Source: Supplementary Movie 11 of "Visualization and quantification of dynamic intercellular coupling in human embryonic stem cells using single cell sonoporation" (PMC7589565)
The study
The authors attach RGD-coated microbubbles to cultured H9 human embryonic stem cells and apply one short ultrasound pulse (8 µs, 0.4 MPa). The pulse drives the bubble to open a brief pore in the membrane of the cell it sits on, so that dye or extracellular calcium can enter. They use this to study communication between cells.

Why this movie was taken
It is one of several calcium recordings of a colony in which a single cell is targeted. Cells are loaded with the calcium indicator fura-2 AM. Single panel, 20x objective, pseudocolour: hue encodes the 340/380 nm ratio, which follows free intracellular calcium (the colour order is not stated; red is probably high and blue low), and brightness follows the 340 nm signal. The printed clock runs from 0 to 924.25 s over 269 frames, about 3.45 s apart. The methods give a 6 min recording, with ultrasound after 1 min; this file is longer, so the pulse time is unsure. The bubble is not marked in the frames shown; no scale bar is visible.

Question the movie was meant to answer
Does calcium change in the colony after one cell is sonoporated, and if so where, when and in what pattern over space and time?

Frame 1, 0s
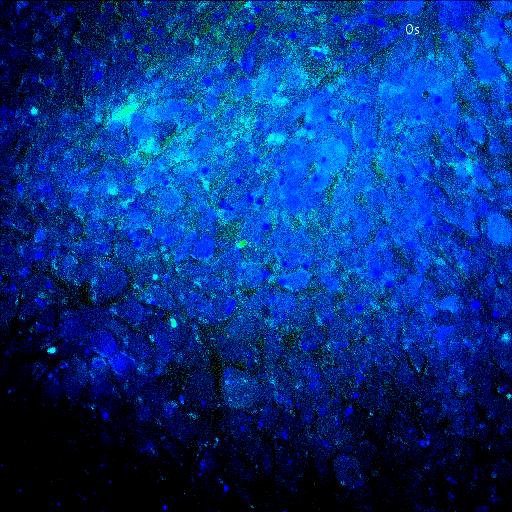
This is a packed colony of human embryonic stem cells at or near calcium rest. Most cells sit at what is probably the low end of the fura-2 ratio scale, with no organised patch or front of raised calcium.

Cells generally hold cytosolic calcium near 100 nM against roughly millimolar calcium outside, because pumps export it or load it into the endoplasmic reticulum. That steep gradient means even a brief membrane pore should flood a cell with calcium until the membrane reseals and the pumps catch up. The experiment asks whether opening one cell in this way also alters its neighbours. In other epithelial-like sheets, such signals pass as IP3 or calcium through gap junctions, or as released ATP acting on purinergic receptors, which empties the neighbours' own stores. Either route could operate here.

A few compact spots and small patches already have a higher ratio. They may be stressed or dying cells, debris, or spontaneously active cells, and one frame cannot separate these. The faint 340 nm signal toward one side of the colony probably reflects fewer cells, less dye or uneven illumination, so ratios there are less reliable. Nothing identifies the targeted cell, and nothing suggests that the pulse has been delivered.

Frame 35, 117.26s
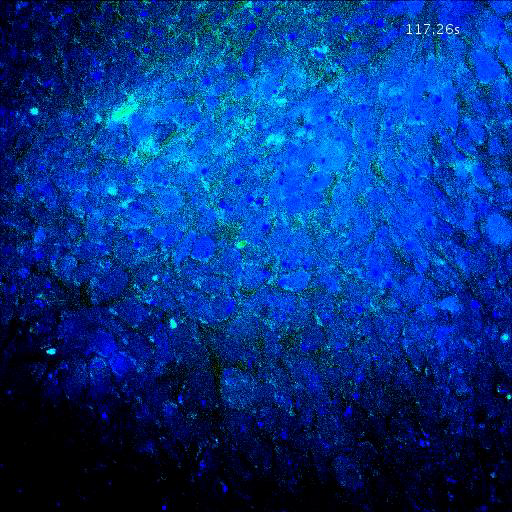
The colony stays at calcium rest for nearly two minutes: no cell shows a sustained rise in fura-2 ratio and no front of raised calcium spreads between neighbours. Influx, pump export and store uptake therefore appear balanced across the sheet.

The compact high-ratio spots and the brighter patch near the upper left of the colony hold nearly the same ratio and place throughout. That makes spontaneous calcium spiking a poor explanation, since spikes normally rise and decay within seconds to tens of seconds. Damaged cells, debris or dye trapped in organelles fit better.

The interval spans the 1 min mark given in the methods, yet no response follows it. Probably the pulse comes later in this longer recording, though a small, brief transient confined to the targeted cell could be missed. A lasting, colony-wide response has not occurred, so this stretch serves as a steady baseline for judging any later change.

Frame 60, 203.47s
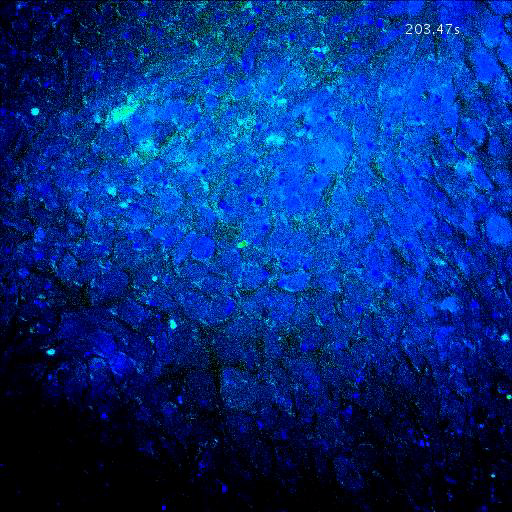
The colony remains at calcium rest past 200 s: no cell develops a sustained rise in fura-2 ratio, and no wave passes between neighbours. The high-ratio spots and the patch at the upper left keep their places and ratios, further weakening the idea that they are spontaneously spiking cells.

The cells at the dim, lower-left side lose a little 340 nm brightness, and the gaps between them stand out slightly more, but their ratio does not clearly shift. Gradual loss of indicator by bleaching or export, or a small focus drift, explains this better than a calcium change, which should move the ratio too.

If the pulse came at 1 min, the sheet shows no lasting or delayed response more than two minutes later. A later pulse still seems more likely. A transient of a few seconds in one cell could fall between the sampled moments, so this stretch rules out only a prolonged or widespread response.

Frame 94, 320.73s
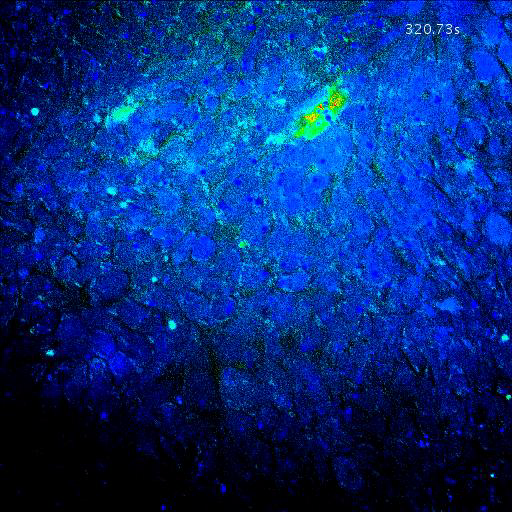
The ultrasound pulse is marked at 300.04 s, with the colony still at rest, so the earlier quiet intervals were all pre-pulse baseline. One frame later, at 303.49 s, a short strip of cytoplasm at upper centre-right jumps to a mid-to-high fura-2 ratio. A second patch at the strip's upper end joins by 306.93 s, and a third segment along its lower side starts at about 307 s and is still rising at 320.73 s, when the strip and the upper patch form two high peaks. The strip is probably the targeted cell, because it leads every other region.

Calcium most likely entered down its steep gradient through the bubble-opened pore, perhaps with release from the endoplasmic reticulum. The ratio is still high about 20 s after the pulse, so pumps have not yet restored rest, whether or not the pore has resealed.

The segments light in sequence rather than together. In this study's recording of an isolated cell (Supplementary Movie 7), calcium filled the whole cell within about 10 s, so a segment that takes longer is more likely an adjoining cell, though borders are unclear. The wider colony keeps a low ratio, so no broad wave is under way.

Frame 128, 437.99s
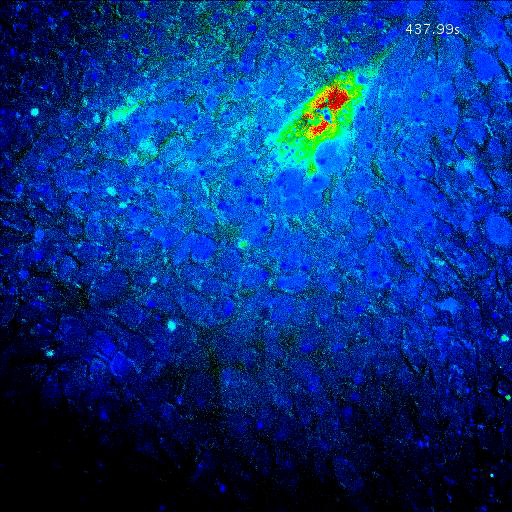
Calcium spreads outward from the targeted strip in a slow, lopsided relay, and nothing has recovered two minutes after the pulse. The tail-like extension at the strip's lower end is half-raised about 35 s after the pulse, the two flanks at about 50 s, and the margin around a rounded cell and the base of a tapering process at about 100 s. The lower segment reaches a near-maximal ratio and becomes, with the patch at the strip's upper end, one of two strong peaks.

Each region rises at its own time and to its own level, which favours adjoining cells receiving calcium or IP3 over one cell filling up. Human embryonic stem cells, including H9, have functional gap junctions (PMC3699729), but borders here do not prove transfer. The front covers roughly one rounded-cell diameter in 100 s, whereas regenerative waves in fly wing epithelium run at about 15 to 36 µm/s (PMC5317010).

The strip and the patch at its upper end also lose roughly a quarter of their 340 nm brightness by about 370 to 400 s, although high calcium should raise it and the lower segment stays bright. Fura-2 is probably leaking through the opened membrane, so this is the best candidate for the sonoporated cell, which a poorly resealed pore would keep loaded. Thinning of the cell could contribute.

The rounded cell keeps a low ratio while signal wraps around it, so spread follows particular cells rather than a uniform cloud of released ATP. The wider colony remains at rest.

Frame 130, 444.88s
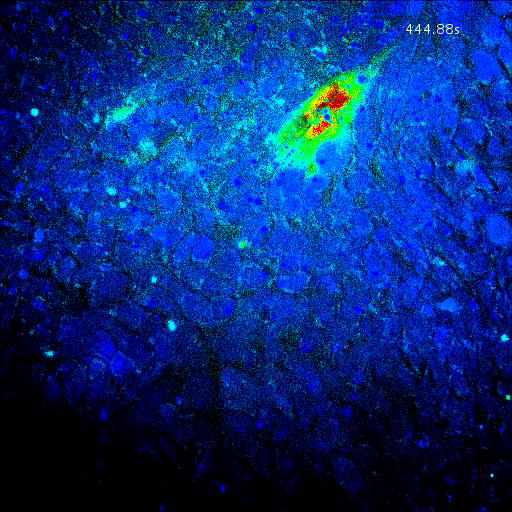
The targeted area holds its calcium load over these 7 s: both peaks keep a high fura-2 ratio with nearly the same extent, and the rounded cell beside them stays low. Entry and release are therefore roughly balanced by pumping and buffering on this timescale, although a ratio near the top of the display could hide a further rise. The thin process may be slightly more elevated, but the difference is close to frame-to-frame noise, so it does not establish further spread.

No neighbouring cell starts a new rise and no front crosses the colony. With one intermediate time point also quiet, a fast regenerative wave is unlikely to have been missed here, but the slow creep described earlier would barely show in so short a span. Cells at the dim lower-left side lose a little more 340 nm brightness without a clear ratio change, again probably from focus, illumination or dye loss rather than calcium signalling.

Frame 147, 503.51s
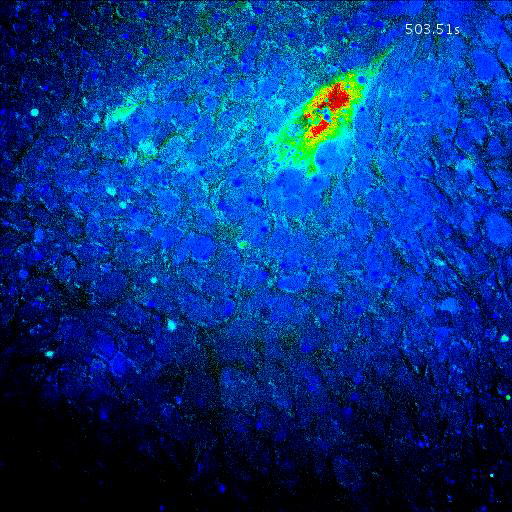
The loaded core holds a plateau more than 200 s after the pulse, while its surroundings go separate ways. The margin around the rounded cell and the thin tapering process are still filling slowly. The tail-like extension and the flank nearest the top of the rounded cell have instead begun to fall, the first regions to recover.

Opposite trends side by side suggest compartments with their own balance of supply and removal. The falling regions are probably neighbours whose pumps already clear more calcium than reaches them, while later neighbours are still being supplied.

The strip that responded first stays dimmer at 340 nm than before the pulse, whereas the equally loaded lower segment keeps its brightness. That difference fits dye lost from one perforated cell and intact membranes beside it. Most of the loss came early, so the pore may now be smaller or closed, and store-operated entry or slow pumping could hold the load.

The rounded cell keeps its low ratio, and no cell outside the territory starts a rise. The dim lower-left cells change only slightly in contrast, without a ratio shift.

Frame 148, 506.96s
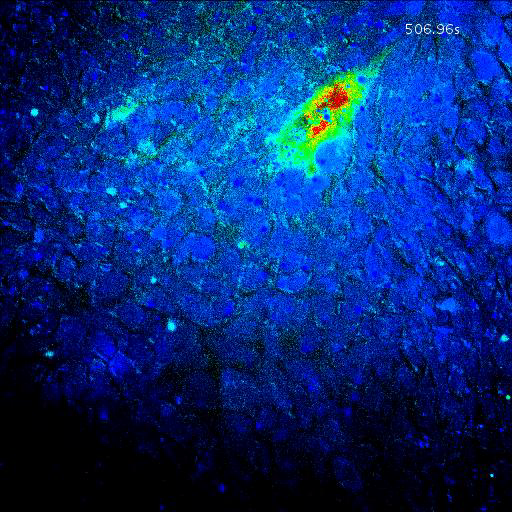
The targeted area stays on its calcium plateau over this single 3.45 s step. Both peaks keep a near-maximal fura-2 ratio, the rounded cell beside them stays low, and no cell outside the territory begins a rise. In the core, entry plus any store release therefore still roughly matches removal and buffering, more than 200 s after the pulse.

The thin tapering process and the edges of the peaks look marginally lower than one frame earlier. A drop this small is within flicker, riding on a process that has been filling slowly since about 55 s after the pulse, so it does not show that pumps have started to win there.

The dim lower-left cells change only in how clearly their outlines show, with no coherent ratio shift, so they give no evidence of a distant calcium response.

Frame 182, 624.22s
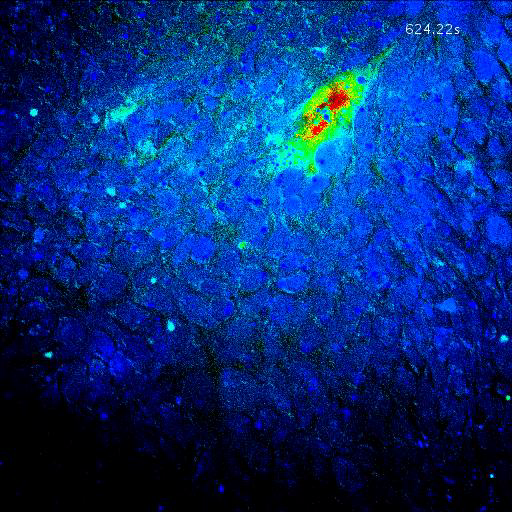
Recovery spreads around the rim of the territory while its core stays loaded with calcium. The tail-like extension, which was already falling, drops most of the way to rest by 624 s. The margin beside the rounded low-ratio cell keeps filling until about 560 s and then reverses, and the flank on the opposite side of the strip turns at about 570 s. Both peaks keep a near-maximal ratio, and the thin process stays raised.

In each falling region, removal by pumps now probably exceeds supply. The regions turn at different times, roughly in the order in which they filled, which fits separate coupled cells each clearing its own smaller load, perhaps helped by junctions closing, as high calcium does to gap junctions in other cells. If they are parts of one cell, calcium entry must be concentrated near the core. Borders still do not decide between these.

The core's lack of recovery more than 320 s after the pulse fits continuing entry or impaired pumping there. No cell outside the territory begins a rise, so the response is contracting locally instead of recruiting the colony.

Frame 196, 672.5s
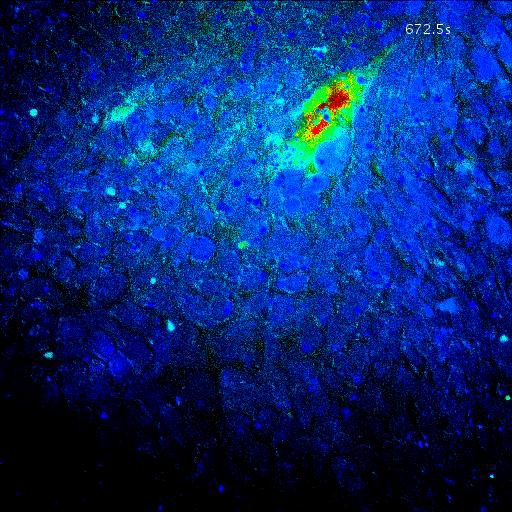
The core of the targeted area keeps its calcium load more than 370 s after the pulse, while recovery at its rim continues at much the same pace. Both peaks hold a near-maximal fura-2 ratio. The margin beside the rounded cell and the flank on the opposite side of the strip keep falling, the tail-like extension is close to rest, and the thin process is unchanged within flicker.

The standing difference between loaded core and recovering rim is itself informative. Buffered calcium and mobile dye normally even out across tens of micrometres of open cytoplasm within seconds to tens of seconds. A gradient lasting minutes therefore needs either a membrane border with little coupling or a steady local source balanced by removal around it. Together with the separate turning times, this favours the rim being one or more neighbouring cells, though visible borders still do not prove it.

The rounded cell stays low and no cell outside the territory begins a rise. The dim lower-left cells vary slightly in brightness without a ratio shift, so the response remains confined.

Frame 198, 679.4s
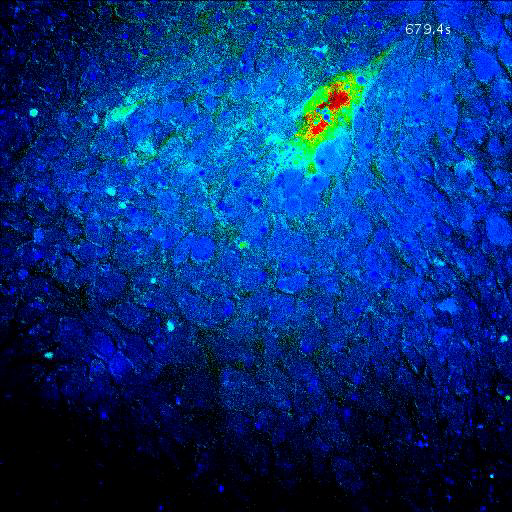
The core of the targeted area stays loaded with calcium over these 7 s. Both peaks keep a near-maximal fura-2 ratio, the tapering process stays faintly raised, and the margin beside the rounded low-ratio cell shows no further drop. Entry and removal therefore remain nearly balanced in the core about 380 s after the pulse, and the rim's recovery is too slow to register in two frames.

The patch at the upper left of the colony looks slightly more elongated and higher in ratio at 679.4 s. This appears as cells across much of the colony brighten slightly together, so focus or illumination explains it better than a delayed calcium response.

The dim lower-left cells also regain some 340 nm brightness without a clear ratio shift. Frame-to-frame flicker of this kind has run through the whole recording on top of a slow, steady dimming, so it does not argue against gradual dye loss. No cell outside the territory joins the response.

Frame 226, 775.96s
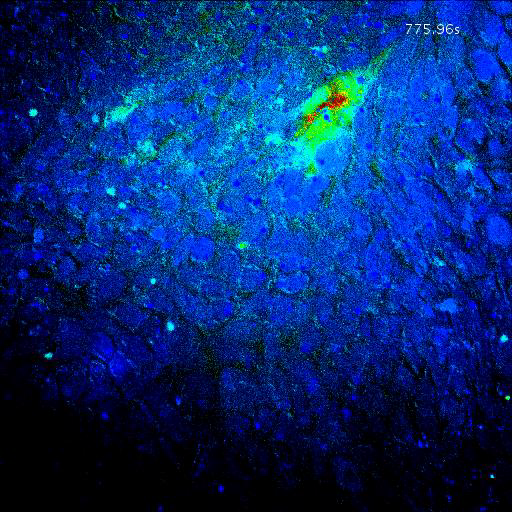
The segment between the loaded strip and the rounded low-ratio cell now recovers, more than 400 s after the pulse, while the strip itself does not. That segment's near-maximal fura-2 ratio falls from about 715 s, and by 775.96 s most of it is mid-range. The flank on the opposite side of the strip bottoms out at a lower mid-range ratio. The peak nearer the tapering process narrows at its edges, leaving a thin high-ratio strip along the core.

The strip is also losing more 340 nm brightness, whereas the clearing segment keeps its brightness throughout. The segment is therefore probably a neighbour with an intact membrane whose pumps overtake a dwindling supply, and the strip the perforated cell that still cannot restore rest. In a dimming cell the ratio becomes less reliable, because background and dye trapped in organelles contribute more.

Recovery has moved from the rim up to the strip, so the remaining source probably lies there. Unequal clearance within one cell would look similar. The process stays raised with little change, the rounded cell stays low, and no cell outside the territory begins a rise.

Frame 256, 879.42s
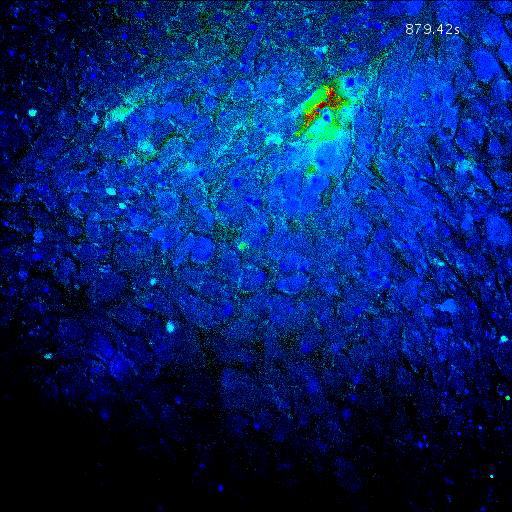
Calcium in the segment beside the rounded cell fires a second, smaller rise before clearing again. Its fura-2 ratio, at a trough near 772 s, climbs back toward the high range by about 790 s and falls below the trough level by about 810 s, while the margin, tail and process base do not follow. A rise confined to one segment for some 35 s cannot be illumination flicker. It is a single oscillation, probably renewed store release or a fresh pulse of supply from the loaded strip. In wounded corneal endothelium, many responding cells oscillate through IP3 signalling (PMC6409003).

After it, the segment drops to a lower mid-range ratio, the flank nearest the tapering process falls steadily, the margin is close to rest and the process fades. Pumps and store uptake probably now outpace entry in these regions.

The opposite flank of the strip goes the other way, rising slowly again since about 790 s, and the narrow strip stays near-maximal about 580 s after the pulse. Some supply therefore persists on that side, from a residual leak or overloaded stores in the dimming strip. The territory behaves as several units out of step, which fits separate coupled cells.

No cell outside the territory begins a rise.

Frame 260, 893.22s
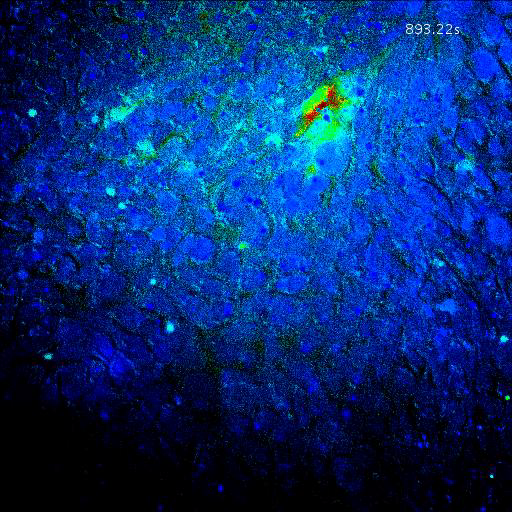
The targeted area changes very little over these 14 s. The narrow core strip keeps a near-maximal fura-2 ratio about 590 s after the pulse, the segment beside the rounded low-ratio cell stays at a lower mid-range ratio, and the opposite flank of the strip is marginally higher. Residual calcium entry, or release from overloaded stores, therefore probably still offsets most of the removal around the strip. Calcium-laden dye trapped in organelles could also hold the ratio up there.

The flank toward the tapering process looks lower at 893.22 s only because a small, low-ratio particle drifts across it, so this is not faster clearance. The process itself remains faintly visible at an unchanged ratio.

The upper-left patches shift slightly in sharpness along with their surroundings but keep their place and ratio, so they give no evidence of a delayed response. No cell outside the territory begins a rise.

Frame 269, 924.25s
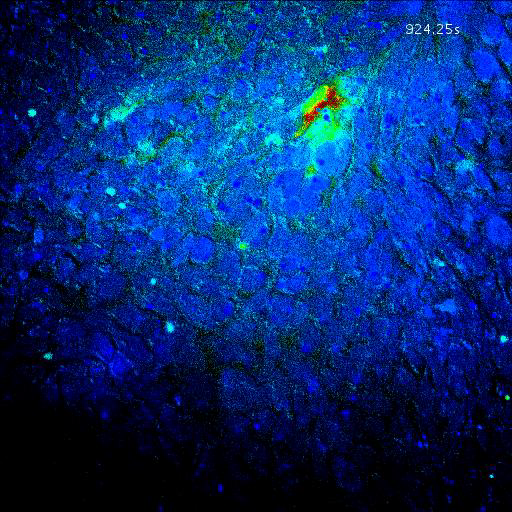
The targeted strip ends the recording still loaded with calcium, more than 620 s after the pulse, and is not recovering. Its near-maximal area fluctuates but is slightly larger at 924.25 s than at 893 s, and the flank on the side away from the rounded cell stays elevated after its slow second rise. The segment beside the rounded cell holds a lower mid-range ratio, the flank toward the process is back to its steady lower level, and the process is a little fainter. Clearance has therefore nearly stopped, with a small residual leak, overloaded stores or calcium-laden trapped dye as likely reasons.

The strip's upper end has lost about half its pre-pulse 340 nm brightness, far more than cells elsewhere, so leakage from a damaged cell is likely and its ratio is now less reliable.

Over the whole movie, calcium rises first in one strip, passes outward through a few regions over about 100 s, then recovers region by region, with one oscillation beside the strip and a slow second rise on its far flank. A perforated cell supplying a few coupled neighbours fits better than one filling cell or a colony-wide wave. Unclear borders leave cell-to-cell transfer likely but unproven.

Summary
Resting stem cells keep cytosolic calcium low by balancing leak against pumps and store uptake, and this colony held that balance until the pulse, marked at 300.04 s. One frame later a short strip reached a raised fura-2 ratio, most likely because calcium entered the targeted cell through the bubble-opened pore, perhaps with store release. Adjoining regions followed in turn: a patch at the strip's upper end within 7 s, a lower segment at about 24 s, flanks at 35 to 50 s, and a margin and tapering process at about 100 s. A rounded body beside them stayed low. The strip and its upper end also lost roughly a quarter of their 340 nm brightness within about 100 s, and more later, so dye probably leaked from the perforated cell. Recovery began in the tail-like extension at about 440 s, reached the margin after about 560 s and the lower segment after about 715 s. That segment then gave one further rise, peaking near 790 s, and the flank on the strip's other side slowly rose again. The strip was still near-maximal at 924.25 s. The rest of the colony stayed near rest.

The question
Calcium does change after sonoporation: it is at rest in the pulse-marked frame and raised at 303.49 s. The pattern is a slow, lopsided and short-range spread, covering about one cell diameter in 100 s (437.99 s), then a plateau (506.96 s), staggered recovery and a single local oscillation (about 770 to 810 s). No wave crosses the colony at any point in the recording. Transfer to a few neighbours is likely, because regions rise, peak and recover on separate schedules, and an isolated cell in this study's Supplementary Movie 7 filled within about 10 s. It is not proven, because borders are indistinct and the bubble is unmarked. The 300 s baseline shows timing, but one recording does not prove cause.

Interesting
First, a rounded body stays at low ratio while the load wraps around it. It could be an uncoupled neighbour or one that clears calcium well; a nucleus with different dye behaviour is less likely but possible. Confidence that it is spared is high; in the reason, low. Membrane and nuclear markers, with dye transfer and gap-junction block, would separate these.

Second, the strip stays at high ratio for over 620 s while its 340 nm signal fades, to about half at its upper end. This suggests a leaking, injured cell, although in a dye-poor cell, background and trapped dye may inflate the ratio. Confidence in the fading is high, in injury moderate. Late propidium iodide, removal of external calcium and fura-2 calibration would test it.

Third, one segment oscillates once and the opposite flank rises a second time while other regions keep falling. Neighbours with intact membranes may be generating their own store-driven signals. Confidence in the events is high, in that cause low. Mosaic-labelled cells, with gap-junction block, IP3-receptor block or apyrase to degrade ATP, would show whether neighbours take part and by which route.

